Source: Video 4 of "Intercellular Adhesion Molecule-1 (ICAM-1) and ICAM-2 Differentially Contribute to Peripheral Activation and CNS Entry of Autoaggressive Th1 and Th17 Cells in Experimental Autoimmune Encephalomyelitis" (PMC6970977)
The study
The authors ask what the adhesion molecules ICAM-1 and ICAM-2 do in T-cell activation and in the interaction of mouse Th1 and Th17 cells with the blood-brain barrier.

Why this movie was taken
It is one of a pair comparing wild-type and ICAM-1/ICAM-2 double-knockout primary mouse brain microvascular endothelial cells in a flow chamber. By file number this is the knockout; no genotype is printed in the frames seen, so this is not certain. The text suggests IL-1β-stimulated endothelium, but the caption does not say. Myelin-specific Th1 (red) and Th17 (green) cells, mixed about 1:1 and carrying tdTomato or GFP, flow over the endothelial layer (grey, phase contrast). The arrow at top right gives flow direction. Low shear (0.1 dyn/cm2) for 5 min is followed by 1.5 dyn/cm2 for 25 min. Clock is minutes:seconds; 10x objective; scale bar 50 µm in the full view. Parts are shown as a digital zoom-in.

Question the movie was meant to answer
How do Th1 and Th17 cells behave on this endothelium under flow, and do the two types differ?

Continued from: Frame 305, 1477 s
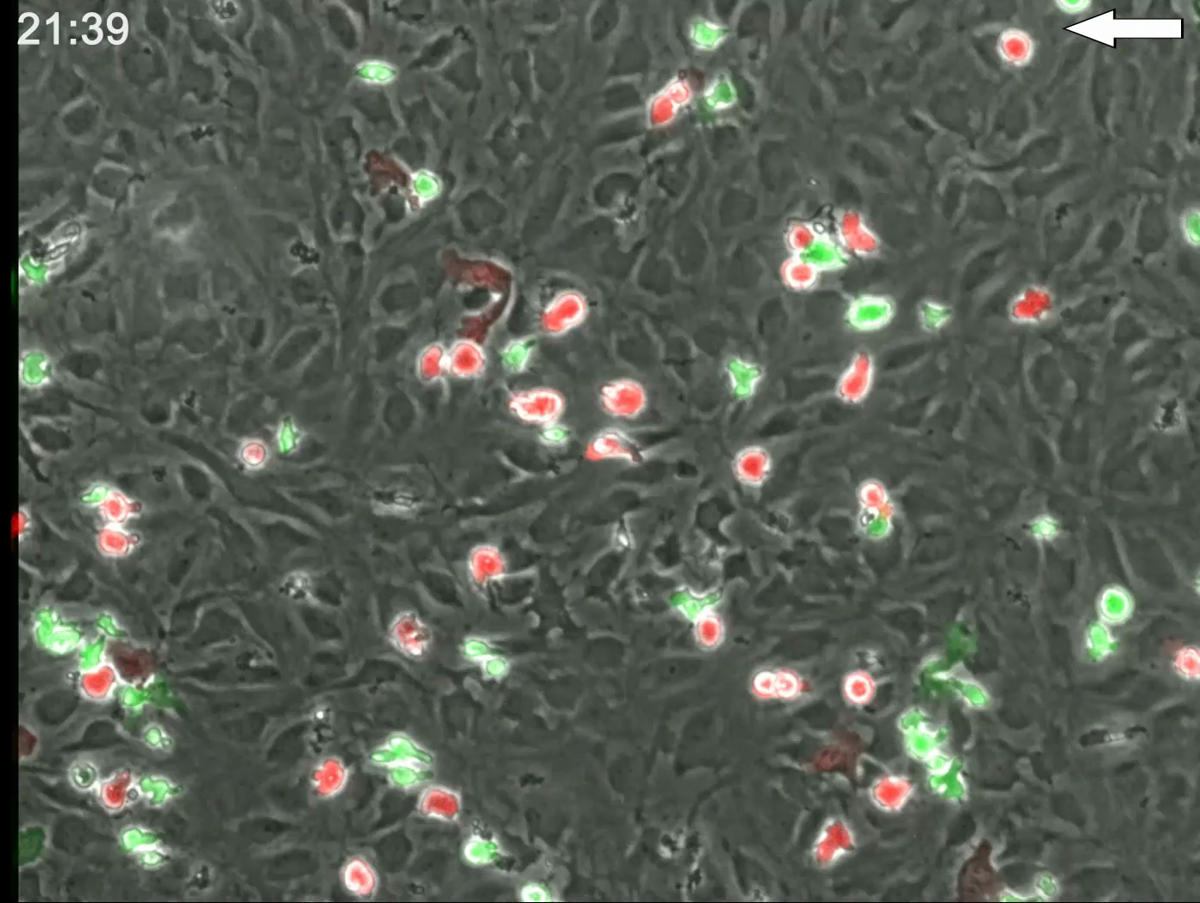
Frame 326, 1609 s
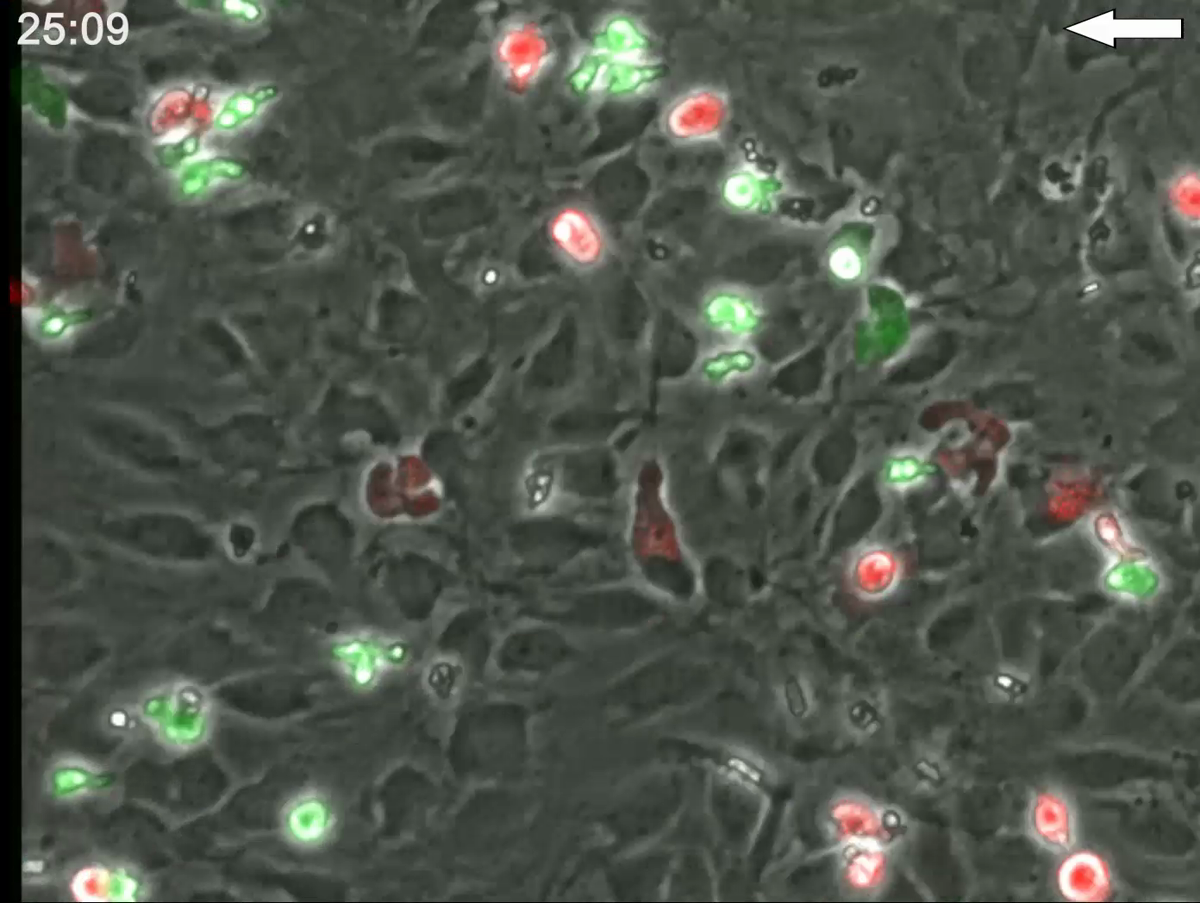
Transmigration is proceeding slowly in both subsets, while most of the T cells left on the surface hold against 1.5 dyn/cm2. One Th1 cell keeps a bright body above a dim tdTomato patch from 22:19 to 24:39. Spending at least two minutes in this two-part state supports my idea that passing the body through is a slow step. A broad, dim GFP sheet beside a Th17 group also persists through 24:39, so the Th17 crossing seen earlier was not a passing shape change.

By 25:09 the closer view, now of another region, shows several Th1 cells that are dim, phase-dark and lobed, curved or tapered. They probably fit the narrow space beneath the endothelium. One Th17 cell is broad and dim, and its neighbour pairs a bright body with a dim extension, suggesting partial passage. Nearby lobed Th17 cells remain bright and on the surface. The monolayer shows no obvious large gap. An ICAM-1/ICAM-2-independent route therefore probably serves both subsets, but this selected region cannot give its frequency.

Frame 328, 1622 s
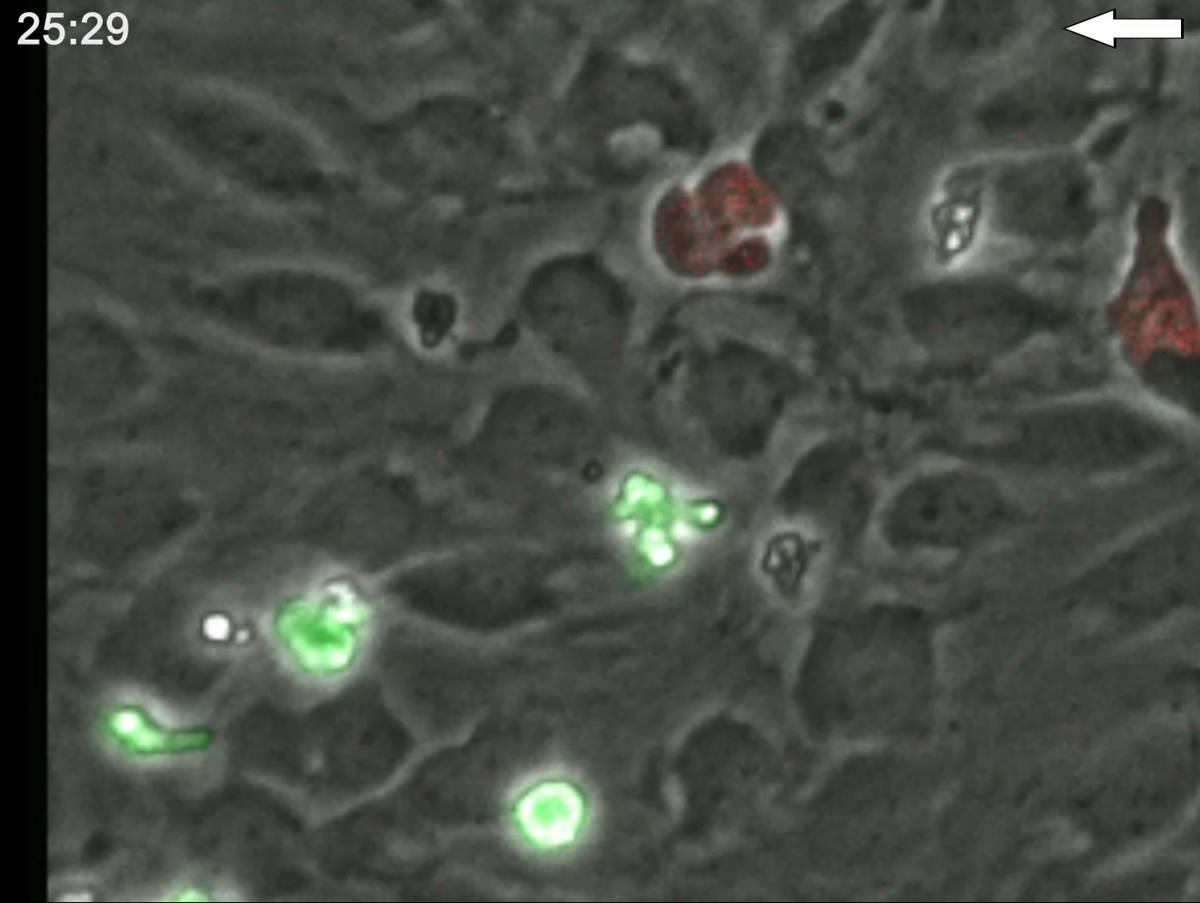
Th17 cells on the luminal side keep remodelling without travelling, while two Th1 cells that have probably crossed stay nearly still. Allowing for the zoom, the T cells hold their positions relative to each other and to the endothelial profiles through 25:29, so adhesion is resisting shear.

The most active Th17 cell rearranges its knobs within about 10 s and keeps a small upstream knob on a narrow neck. This probably reflects actin-driven protrusion competing with cortical contraction, with no single leading edge. A dim GFP rim at its lower end at 25:29 might be an early flat contact, but is too small to call diapedesis. Further downstream, a Th17 cell slims into a compact head with an upstream tail, perhaps a uropod or tether, yet makes no clear advance. The round Th17 cell hardly changes.

The lobed and tapered Th1 cells remain phase-dark with sharp outlines, which supports a settled subendothelial position, although focus alone cannot prove it. Without ICAM-1 and ICAM-2, weak LFA-1 traction could explain the stationary remodelling.

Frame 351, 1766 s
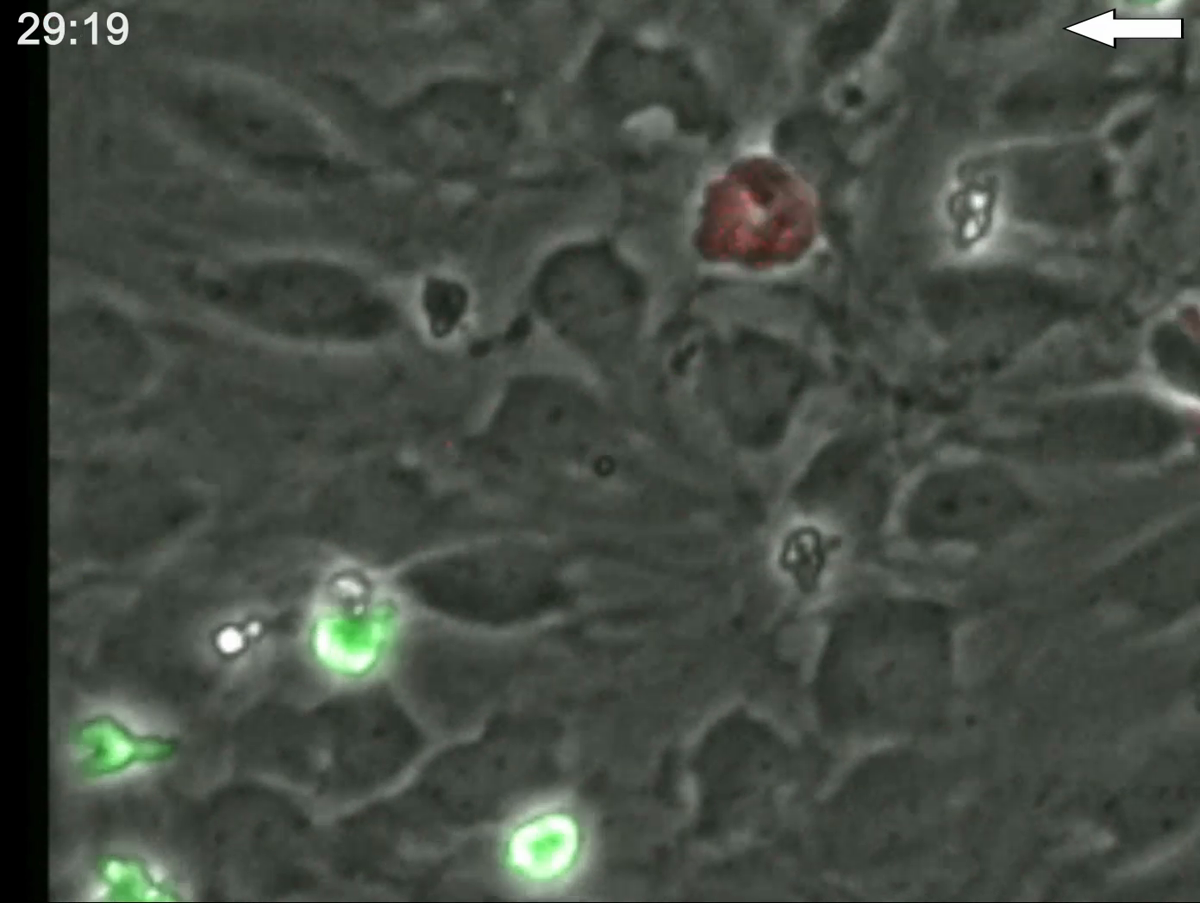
A Th17 cell loses its anchorage in steps after a long hold, while Th1 cells that have probably crossed keep moving beneath the endothelium. The circled Th17 cell reshapes at one site through 28:09, its upstream knob persisting like a uropod or tether. At 28:19 its GFP runs ahead of its phase outline; it lies about 30 µm downstream by 28:29 and 50 µm by 28:39, passing another Th17 cell, and is gone by 28:59. At a few µm/s it is slower than a free cell, so remaining bonds or tethers probably yielded one after another, as expected without ICAM-1 and ICAM-2. It leaves no flat GFP patch, so its dim rim was probably transient spreading rather than early diapedesis.

Another Th17 cell broadens into a crescent at 26:09, then rounds up by 27:19 and holds, suggesting failed spreading. The tailed Th17 cell only slips slightly.

The phase-dark Th1 cell remodels from lobed to rounded in about the same place. The tapered Th1 cell has moved almost out of the close view on its upstream side, which shear could not do, so it probably crawls while sheltered from the flow. That corrects my "settled" reading and suggests some motility is intact.

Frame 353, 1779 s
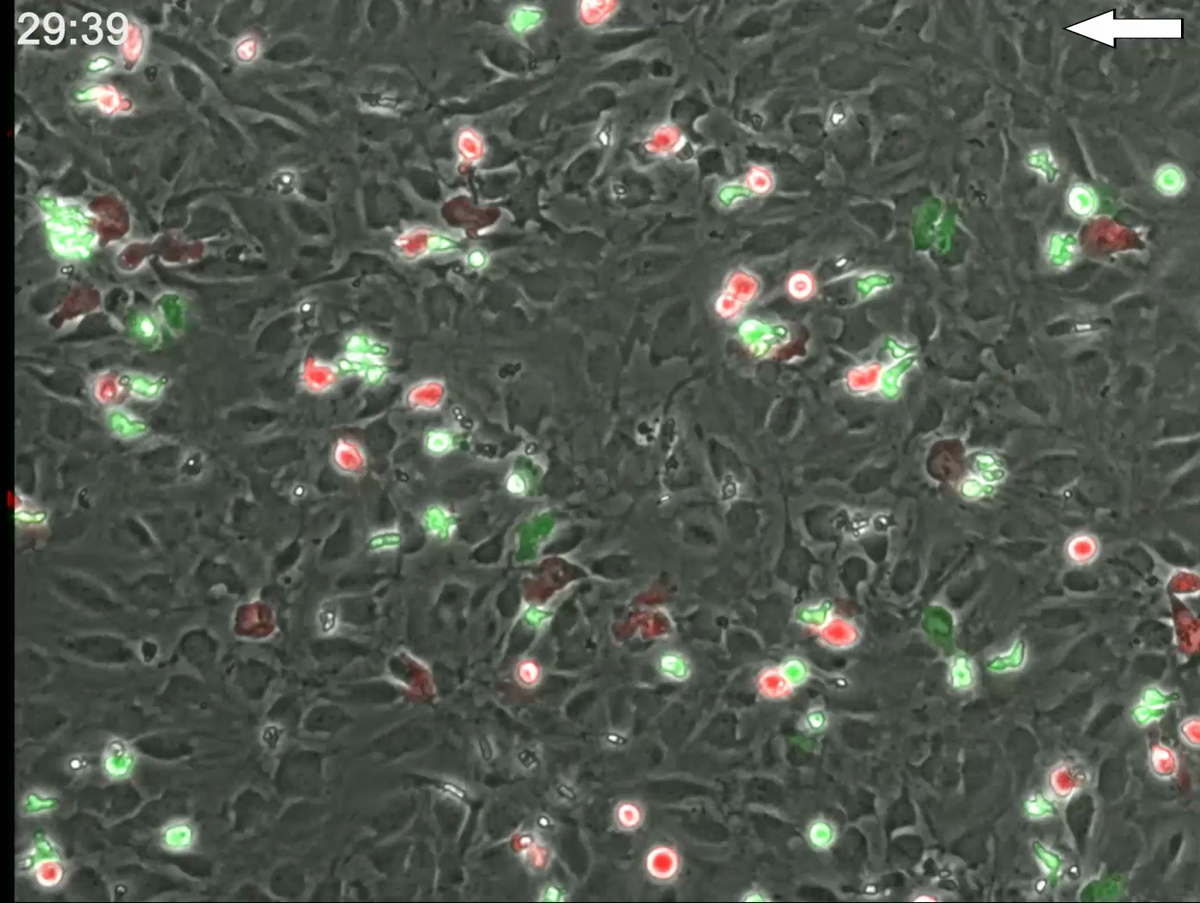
The T cells end the 1.5 dyn/cm2 period divided between surface-bound and apparently subendothelial populations, with little net movement over these last 20 s. The tapered Th1 cell is fully visible again at 29:29, dim and phase-dark, its concave side fitted around a dark endothelial profile, as expected if it moulds itself to the space beneath the monolayer. Since 25:19 it has moved about 18 µm, mostly across the flow and only about 8 µm upstream. Its crawling, some 4 µm/min, therefore looks guided by what surrounds it rather than by flow. The other phase-dark Th1 cell only reshapes its edge. The tailed and rounded Th17 cells keep their sites, while the lost Th17 cell's site stays bare.

Across the wider field, many cells of both subsets remain bright on the surface. Flattened, dim Th1 profiles number about a dozen, against perhaps half as many for Th17. This restores a modest Th1 bias, although bright Th17 clusters could hide dim GFP and the larger Th1 number at the start could contribute. VCAM-1 probably sustains adhesion, while ICAM-1/ICAM-2-independent crossing serves a minority of both subsets.

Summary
T cells are captured on ICAM-1/ICAM-2-deficient brain endothelium at low shear. Bonds that survive higher shear then determine which cells remain to spread, crawl or cross. Th1 and Th17 cells accumulated, partly in mixed clusters, until about 4:56. The 1.5 dyn/cm2 label appears by 3:26, but losses began near 5:06, when about a quarter of stationary Th1 and a sixth of Th17 cells or clumps left. Surface cells extended and retracted protrusions with little travel: one Th1 cell stayed near one spot from about 19:56 to 29:46. Several T cells, mostly Th17, slipped in steps or detached, at 17:29, 20:09–21:29 and 28:19–28:59. From about 10:30, some cells lost their bright bodies and became broad, dim and phase-dark, probably by diapedesis; by 29:39 a minority of both subsets looked like this, with no large endothelial gaps. VCAM-1 probably supplies the anchorage, while missing ICAM-1 and ICAM-2 deprive LFA-1 of traction. The movie identifies neither bond.

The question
The movie answers this partly. Both subsets arrest, resist shear, probe with poor crawling, detach and apparently cross. The genotype is stated on the title card, and the wild-type companion movie gives the contrast. There, about 150–160 Th1 and 180 Th17 cells or clumps were stationary near 5 min, against about 120 and 76 here, and Th1 numbers did not fall at the shear step. The wild-type close views show a Th17 cell crawling several cell lengths against the flow and a Th1 cell crossing; this movie's close views are labelled impaired crawling and detaching. This fits ICAM-1 and ICAM-2 supporting firm hold and directed crawling without being essential for crossing, but it is one recording of each genotype, with input not shown. No firm Th1–Th17 difference emerges. Flattened Th1 cells were about twice as numerous as Th17 at 29:39, but Th1 also adhered in larger numbers at the start, and the followed cells were chosen for display.

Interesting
First, a phase-dark Th1 cell moved about 18 µm between 25:19 and 29:29, mostly across the flow and slightly upstream. Shelter beneath the endothelium may restore crawling, perhaps on matrix ligands. I am fairly sure of the movement, less of the location. Confocal imaging with endothelial and matrix markers, plus integrin blockade, would test this.

Second, crossing times differ widely. One Th1 cell had a faint flat patch by 7:26 and did not lose its bright body until about 14:00, whereas another flattened in just over a minute (13:46–15:06). Moving the nucleus through, or finding an open site, could limit crossing. I am fairly sure of the two-part state but not its cause. Nuclear and junction reporters would show the delay and the route.

Third, several flattened Th1 cells lie beside bright T cells, often Th17, at 29:39. They may share permissive endothelial sites, or an early crosser may ease later passage. My confidence is low, because clustering before arrest could explain it. Comparing spacing with randomised positions, and repeating with sparse or single-subset input, would distinguish these.

